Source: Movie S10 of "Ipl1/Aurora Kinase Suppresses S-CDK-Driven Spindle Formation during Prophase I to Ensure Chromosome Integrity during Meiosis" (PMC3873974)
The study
The authors deplete or inhibit Ipl1 in meiotic yeast cells, combine this with other cell-cycle mutations, and follow spindle pole bodies, spindles and chromosomes in prophase I.

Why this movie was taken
It tests the part played by Cdc5 polo kinase. The cells are ipl1-mn dmc1Δ cdc5-mn: Ipl1 and Cdc5 are depleted in meiosis, and loss of Dmc1 leaves DNA breaks unrepaired, so the DNA damage response is switched on. Imaging in a microfluidic chamber starts at 8 h of the meiotic time course. Live-cell images are maximum-intensity projections. Four panels: top left, H2B-mCherry (DNA, labelled W=594); top right, Tub1-GFP (tubulin, W=523); bottom left, empty except for the 15 µm scale bar; bottom right, merge (H2B magenta, tubulin green). The clock runs from 0 to 2 h over 13 frames, about 10 min apart if evenly spaced; the paper describes this imaging as 8–11 h. The caption's figure number does not match the published figures.

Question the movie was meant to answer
What do tubulin and the nuclei do over time in these cells, and do any cells form spindles?

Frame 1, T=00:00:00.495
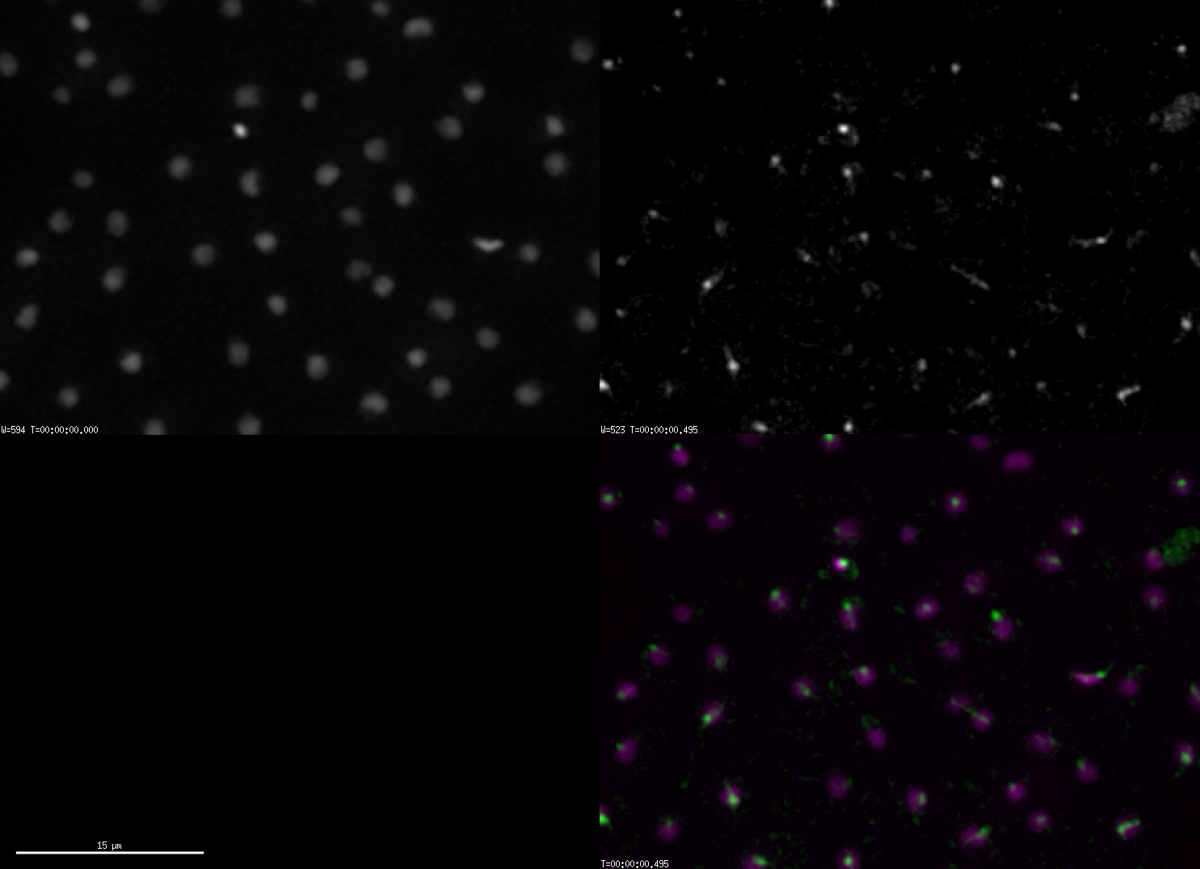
These yeast cells are in meiotic prophase I, when homologous chromosomes recombine inside an intact nucleus. Microtubules grow from spindle pole bodies embedded in the nuclear envelope. The duplicated poles normally stay side by side, sharing one microtubule array, until Cdk activity and kinesin-5 motors drive them apart to build a bipolar spindle. Without Dmc1, unrepaired breaks keep the checkpoint active, which in other work blocks Ndt80 and so the normal induction of Cdc5. The experiment asks whether cells lacking Ipl1 can still assemble spindles under this arrest when Cdc5 is depleted too.

Most cells look undivided: each has one compact, rounded H2B mass about 2 µm across, many with a single Tub1 focus on or beside it, as expected for unseparated poles. The focus alone cannot show whether two poles lie within it. The population is not uniform, though. Several nuclei carry short Tub1 bars, which could be short spindles or bundles from one pole. One thin Tub1 line joins two neighbouring H2B masses, perhaps an elongated spindle, though projection could superimpose separate cells. Another nucleus is stretched along a Tub1 streak, and one is unusually bright and compact, possibly an unhealthy cell. Whether these bars are stable or transient needs later frames.

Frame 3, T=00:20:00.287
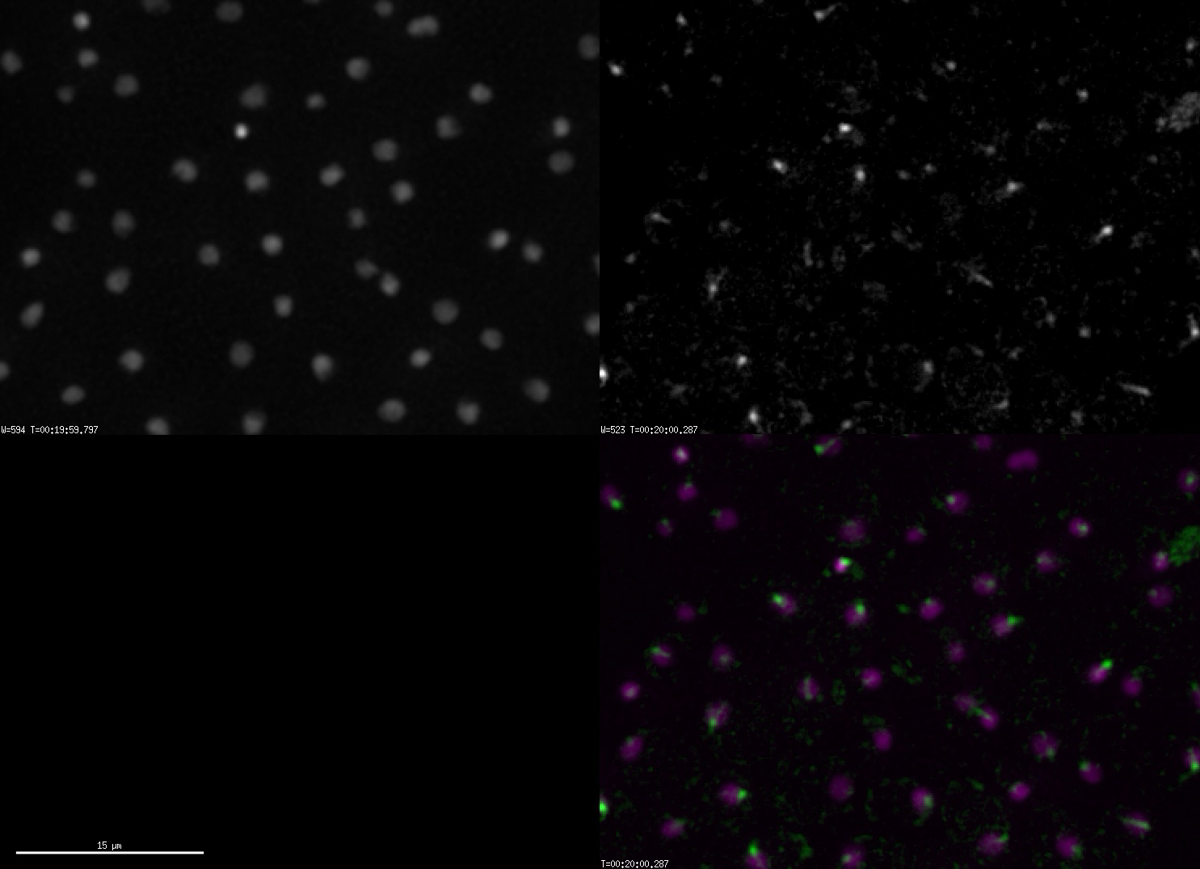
The arrested cells keep remodelling their microtubules without dividing their chromosomes: no H2B mass clearly splits in these 20 minutes. The nucleus that was drawn out along a Tub1 streak shortens by 10 minutes and is rounded by 20, leaving a bright Tub1 focus at one edge. Its stretching was therefore reversible and did not lead to segregation. Pulling or pushing by microtubules could have caused it, but in other budding yeast work actin also drives prophase nuclear movement and deformation, and this movie cannot separate the two.

Other cells' arrays change between sampled times, with some bars giving way to compact foci and foci shifting around the nucleus, as expected if dynamic microtubules grow from unseparated poles. The line between the two neighbouring H2B masses does not elongate and the masses move no farther apart, which weakens the case for an anaphase-like spindle. One nucleus retains a thin bar about 2 µm long at all three times. It is the better candidate for a short spindle, although two poles cannot be resolved without a pole marker.

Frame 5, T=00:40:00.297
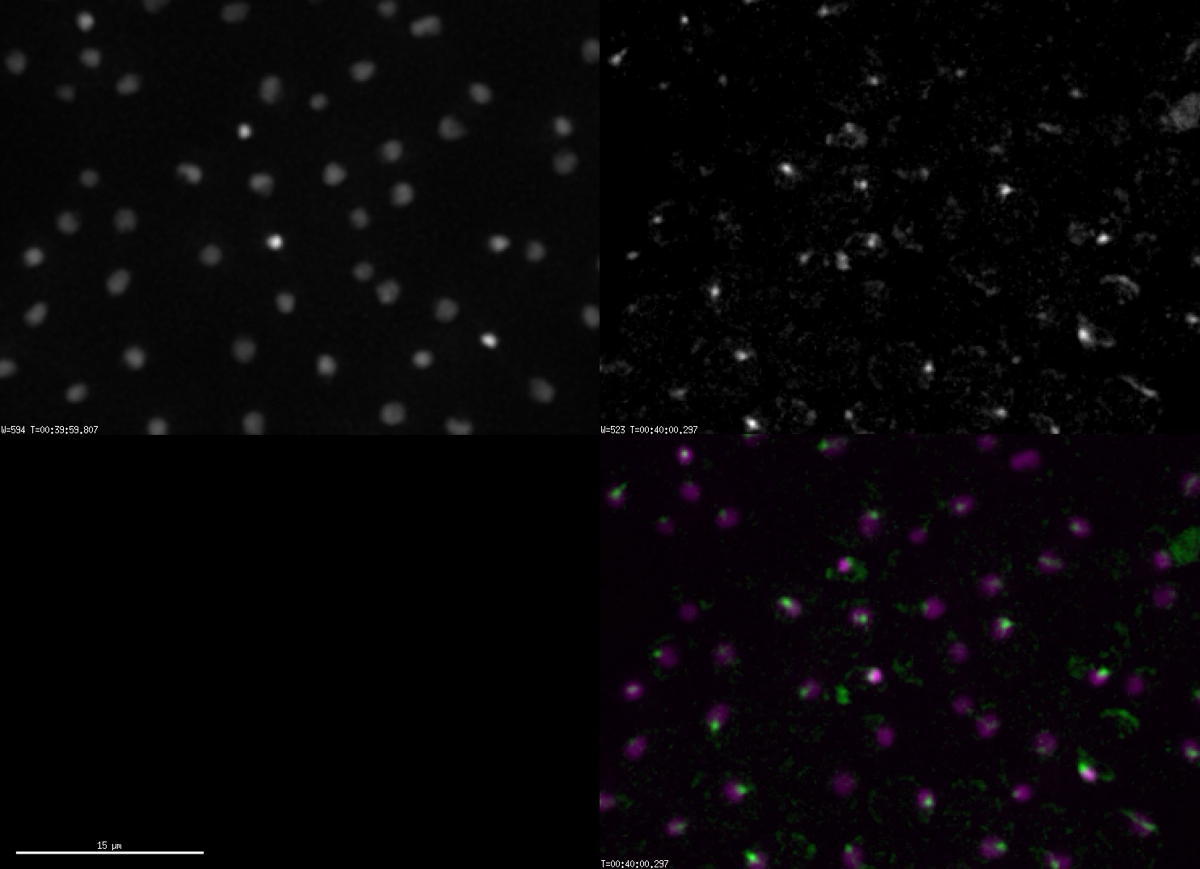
Two nuclei change markedly, while no H2B mass clearly divides anywhere. In one, the chromatin becomes small and bright between 20 and 30 minutes: its H2B peak nearly triples and its total signal rises by about two-thirds. The other compacts progressively to 40. Tub1 patches or crescents lie near both, without forming a spindle. Compaction alone would not raise total H2B signal, so these are probably failing cells with collapsing chromatin, plus some autofluorescence, rather than metaphase condensation; no viability marker confirms it. The nucleus stretched at the start is now compact, but it too has gained a diffuse Tub1 patch alongside, so its rounding may not be a healthy recovery.

The Tub1 line linking the two neighbouring nuclei is lost. By 30 minutes a short bar lies on just one of them, and both masses stay about 2.5 µm apart, so the line does not behave like an anaphase spindle. The candidate short spindle needs caution: its bar is blurred and shorter at 30 minutes, then about 3 µm long at 40, reaching past a single H2B mass. Cytoplasmic microtubules growing from unseparated poles could do this. Another nucleus now carries a short bar across it, so occasional short spindles remain possible.

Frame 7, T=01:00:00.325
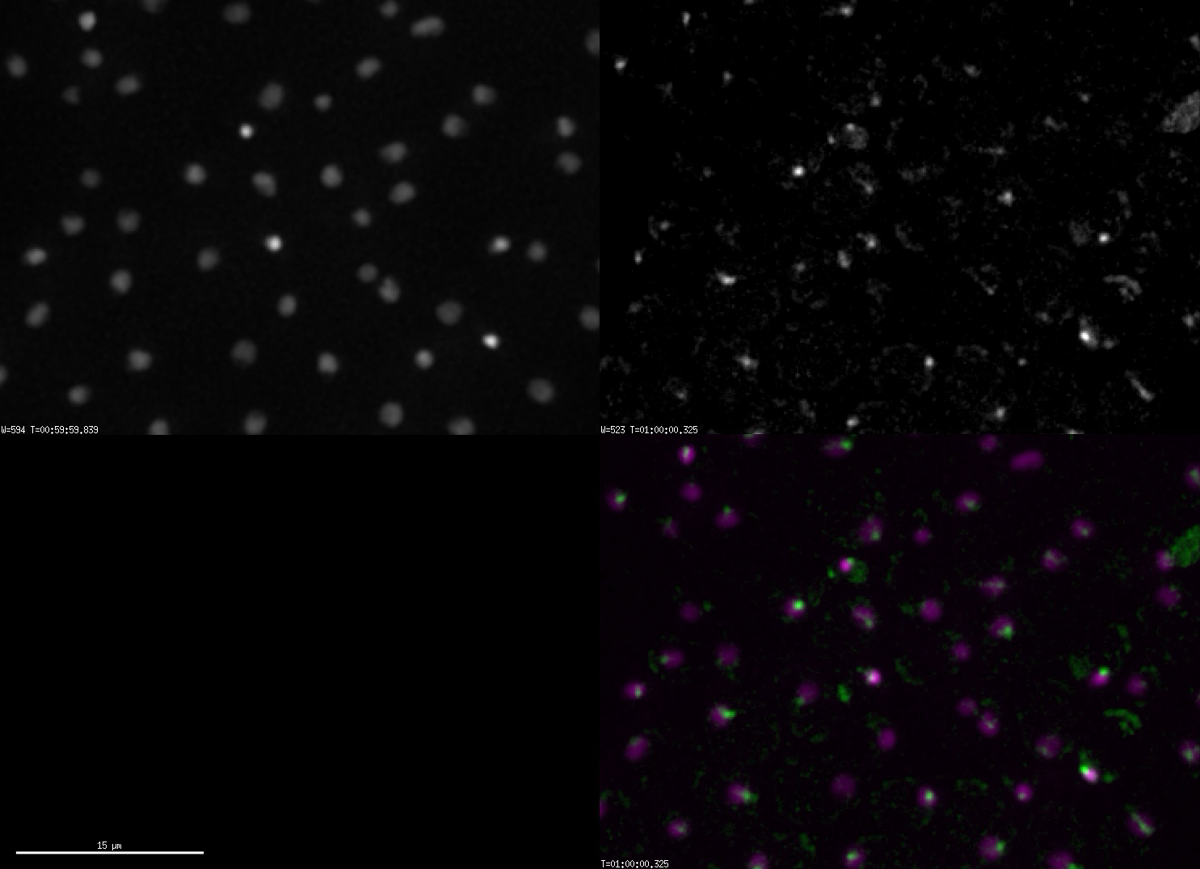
The prophase arrest holds: microtubules keep reorganising around single, undivided nuclei, and no H2B mass clearly splits. In one cell the Tub1 focus moves from one side of the nucleus to the opposite side by 50 minutes, then to a third side with a short projection by 60. Another nucleus, elongated at 40 minutes, is rounded by 60 with one compact focus. Both fit unseparated poles with dynamic microtubules on a mobile nucleus, though whether the pole or the whole nucleus turned is unclear.

The best spindle candidate persists. Its bar changes angle, shortens to 2–2.5 µm and again lies almost wholly across one H2B mass, so a short spindle remains plausible.

The Tub1 line between the two neighbouring nuclei reappears at 50 minutes and by 60 is only a short signal on one of them, while the masses stay 2.1–2.2 µm apart. A bundle that repeatedly grows from one nucleus toward its neighbour would explain this better than an elongating anaphase spindle. The small, bright nuclei do not recover, supporting cell failure. The nucleus stretched at the start also stays compact beside its diffuse Tub1 patch, and its H2B is now brighter.

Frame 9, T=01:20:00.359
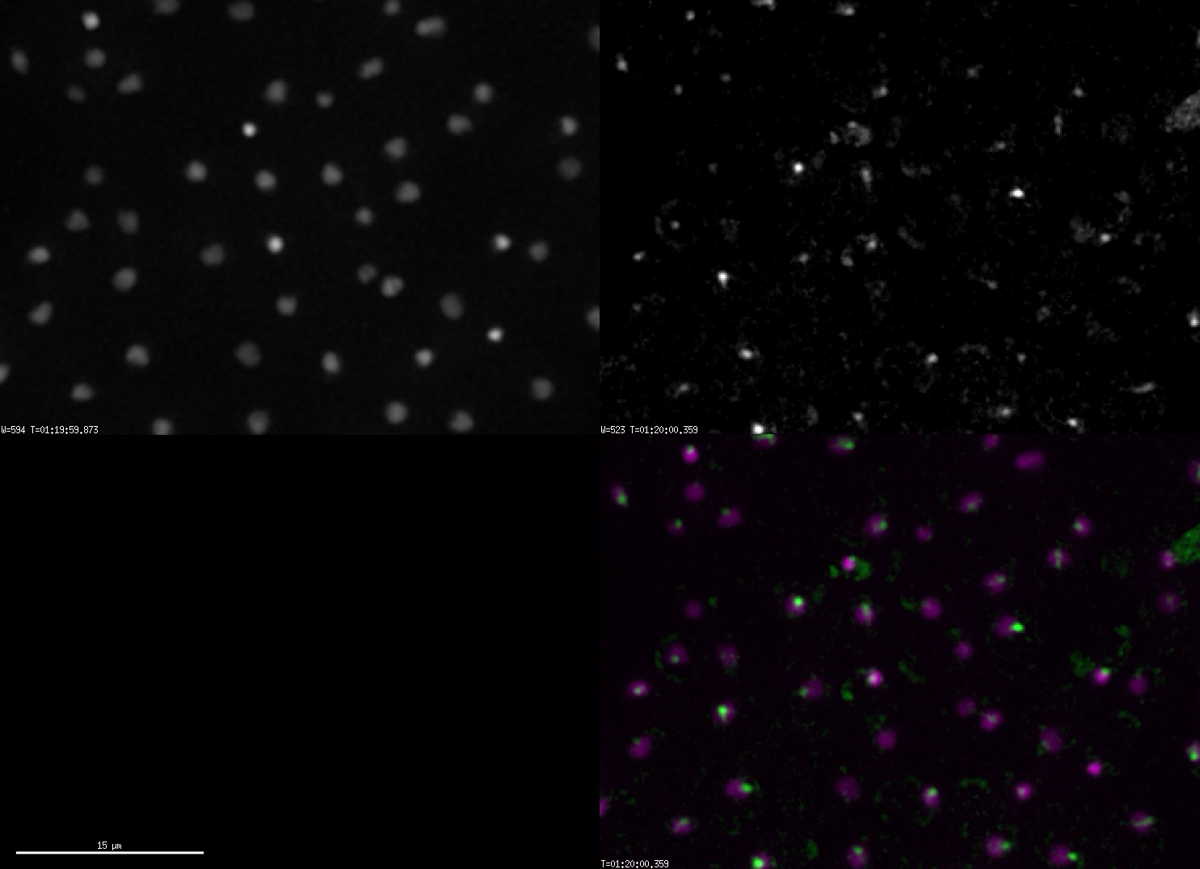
The cells remain arrested with undivided nuclei, and their microtubule arrays keep turning over. The strongest spindle candidate lengthens to about 3 µm at 70 minutes, then shortens to about 2 µm and swings sharply in angle by 80, still as a single bar across one H2B mass. This is compatible with a short spindle rotating with its nucleus, but not with progressive anaphase elongation. A second nucleus has a 1.5–2 µm bar across it at both 70 and 80 minutes, so it is also a candidate, though unseparated poles with a bundle remain possible.

Elsewhere Tub1 stays focal. One focus crosses to the other side of its nucleus by 70 minutes, and another brightens steadily at the nuclear edge, perhaps as microtubules gather around an unseparated pole.

One failing cell loses its bright Tub1 patch and focus between 70 and 80 minutes. Its small nucleus persists, but the total H2B signal falls by about a fifth in the same step. A joint, abrupt loss probably means that the cell's contents leaked or its autofluorescence dropped, strengthening the case for cell death over metaphase condensation.

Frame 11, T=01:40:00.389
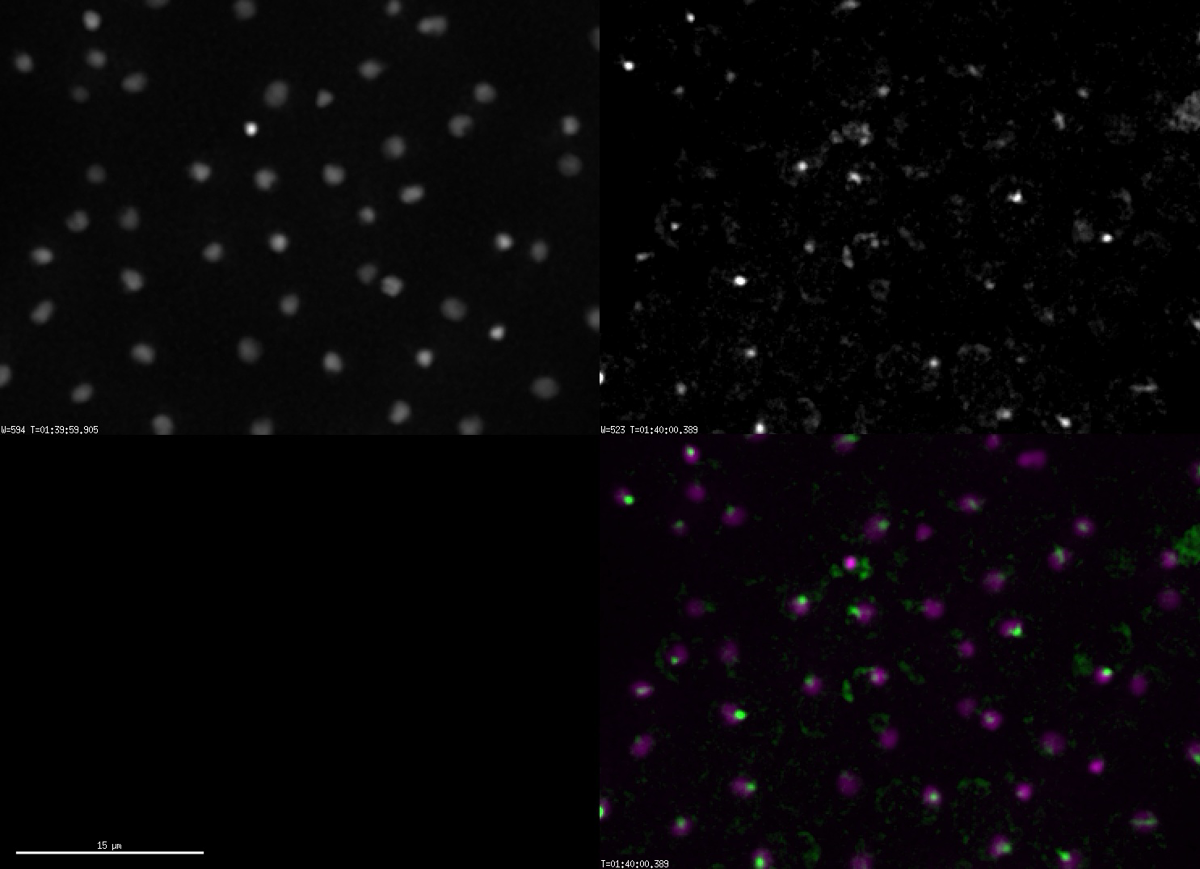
The arrest continues, and several bars prove short-lived. In one cell, a Tub1 focus over the nucleus draws out into a streak by 90 minutes, then becomes a bright focus at the opposite nuclear edge by 100. In two others, elongated Tub1 signals give way to compact foci. This favours unseparated poles whose microtubule bundles grow and shrink, perhaps as the nucleus rotates, over spindles that are built and then elongate.

One of the two short-spindle candidates still holds: a thin bar of about 2 µm spans a single H2B mass throughout the interval. The other becomes shorter and more blob-like by 100 minutes. A further nucleus, at the edge of the field, carries a roughly 2 µm bar at 90 minutes that is brighter at one end, as a bundle from one pole might be, and is shorter at 100. Any bipolar arrays are therefore probably few and do not progress to anaphase, since no chromatin divides.

The abnormally compact nuclei decline differently. The brightest loses its distinct Tub1 focus by 90 minutes and keeps only patchy Tub1 nearby. The nucleus that had compacted by 40 minutes shows the clearest dimming: its H2B peak falls by a quarter while its outline widens slightly, perhaps as the chromatin loosens; a focus change could contribute.

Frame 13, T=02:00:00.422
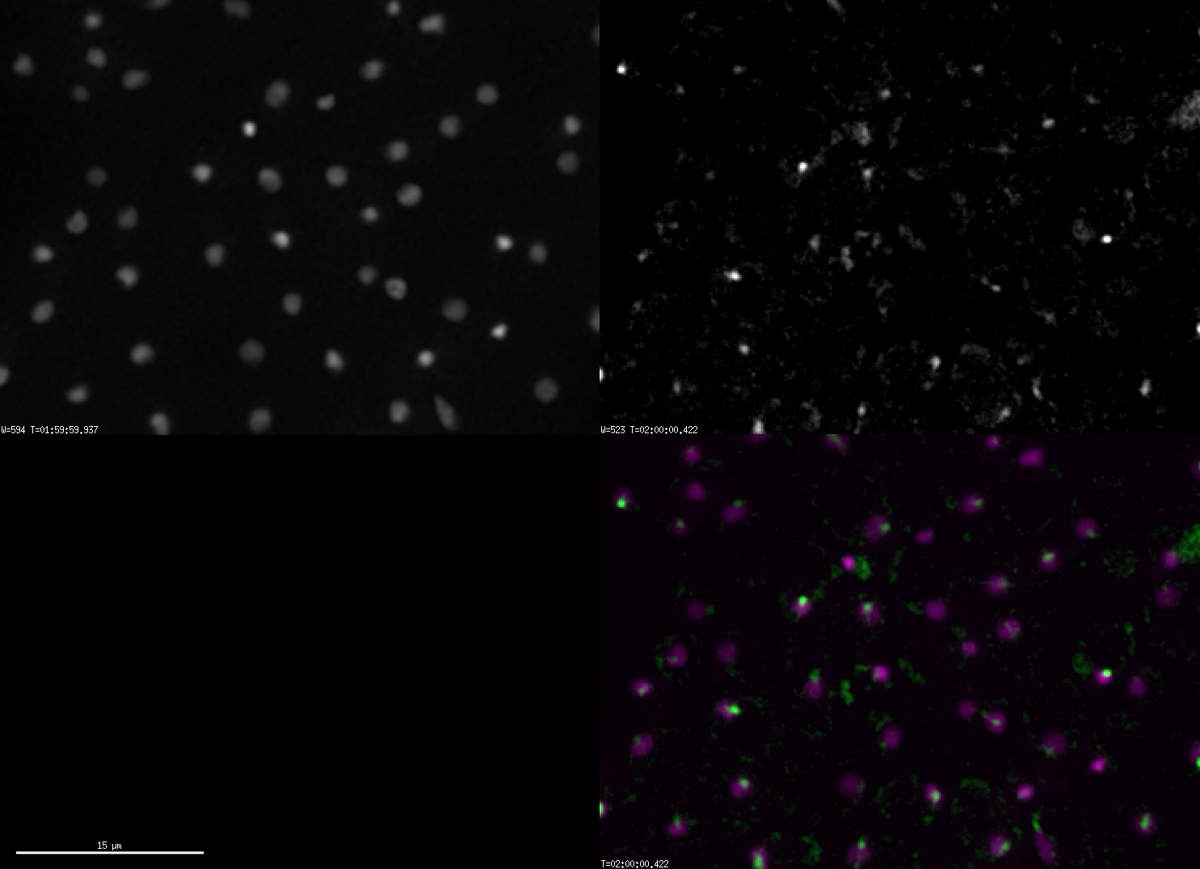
The cells finish the movie with undivided nuclei, but one is sharply deformed. Rounded when last seen almost whole and then partly cut by the edge of the field, this nucleus shifts more than 2 µm between 110 and 120 minutes and is drawn into a taper about 2.6 µm long. A Tub1 streak of 1.5–2 µm extends beyond its pointed, leading end. The movement toward the streak suggests pulling at the spindle poles in the nuclear envelope, probably by cytoplasmic microtubules, although actin moves and deforms yeast prophase nuclei in other work (PMC8656277) and could have done so here. The chromatin stays in one mass, so this is not visible segregation.

The last persistent spindle candidate shortens to about 1.5 µm by 110 minutes, and by 120 its bar has swung from horizontal to nearly upright. It could still be a short spindle, but never elongates progressively. The second candidate's bar, still across its nucleus at 110 minutes, becomes a compact focus by 120, favouring a dynamic bundle from unseparated poles. Several other foci fade together, which may partly reflect a focus shift.

Over two hours, most cells therefore show no convincing stable spindle. Tub1 bars of at least 1.5 µm are about five times commoner in the companion movie of ipl1-mn dmc1Δ cells that retain Cdc5, so Cdc5 probably promotes these early spindles, though these are single movies whose timing may differ.

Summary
In prophase I, duplicated spindle pole bodies normally remain together in the nuclear envelope and organise one microtubule array. In other work, unrepaired breaks inhibit Ndt80, which is needed to express Cdc5 (PMC8533733), and Ipl1 prevents spindle assembly in prophase I (PMC5733479), so spindles could form early without it. Here, nearly all cells keep one undivided H2B mass for 2 h. Most Tub1 is in foci at the nucleus, with bars and streaks that appear and collapse.

At 0 min one nucleus is stretched along a Tub1 streak; it rounds up by 20–30 min, keeps a bright focus to 120, but becomes smaller and brighter beside a diffuse Tub1 patch. A Tub1 line linking two neighbouring nuclei comes and goes without the nuclei separating. One nucleus carries a bar, about 1.5–3 µm long, that changes length and angle throughout. Chromatin becomes small and bright in two further cells by 30–40 min, probably as they fail. At 120 min another nucleus is drawn into a taper behind a Tub1 streak. No chromatin visibly segregates.

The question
Tub1 arrays stay dynamic, alternating among foci, bars and streaks, while nuclei move and occasionally deform but do not visibly divide. Most cells form no convincing stable spindle. One nucleus remains a plausible short-spindle candidate: its bar spans the H2B mass at 60 and 100 minutes, but reaches past it at 40 and is short and nearly upright at 120. A second candidate ends as a focus, and a bar at the edge of the field is usually brighter at one end. Without a pole marker, a short spindle cannot be distinguished from a bundle growing from unseparated poles, and 10-minute sampling could miss brief spindles.

Companion movies help with Cdc5. Tub1 bars at least 1.5 µm long occur at about 7% of observations of nuclei with Tub1 here (32 of 457), against 35% over the first 2 h of ipl1-mn dmc1Δ cells that retain Cdc5 (144 of 407) and 2% in dmc1Δ cdc5-mn cells that retain Ipl1 (6 of 305). Cdc5 therefore probably promotes the early spindles released by Ipl1 loss. It does not appear essential: the movie of this same genotype labelled 12 h contains many straight bars (20%; 86 of 430) and at least one cell whose chromatin separates. Depletion seems to delay spindles rather than abolish them, although residual Cdc5 is possible. Each comparison rests on one movie, with different contrast and perhaps timing, and bar length alone does not prove two poles.

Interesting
First, Cdc5 depletion matters even though the checkpoint should already restrain Cdc5 production in dmc1Δ cells. A low, Ndt80-independent supply of Cdc5 may suffice when Ipl1 is absent, or some cells may escape the checkpoint; this is a guess. Measuring Cdc5 with a pole marker in the same cells would test it.

Second, whole nuclei stretch beside Tub1 streaks (0 and 120 minutes). The later one moves more than 2 µm with its Tub1 end leading, which favours pulling at the poles, by cytoplasmic microtubules or possibly actin. The shape change is clear; the cause is uncertain. Separate latrunculin and microtubule-depolymerising treatments, with faster imaging, would test this.

Third, a few nuclei become small and bright beside patchy Tub1. One gains about two-thirds in total H2B signal by 30 minutes, then loses its Tub1 patch and about a fifth of its H2B signal together between 70 and 80. Simple condensation should not change total H2B, so cell death with some autofluorescence is likelier than metaphase, with moderate confidence. A viability dye and matched controls would show whether genotype, long arrest or imaging is responsible.

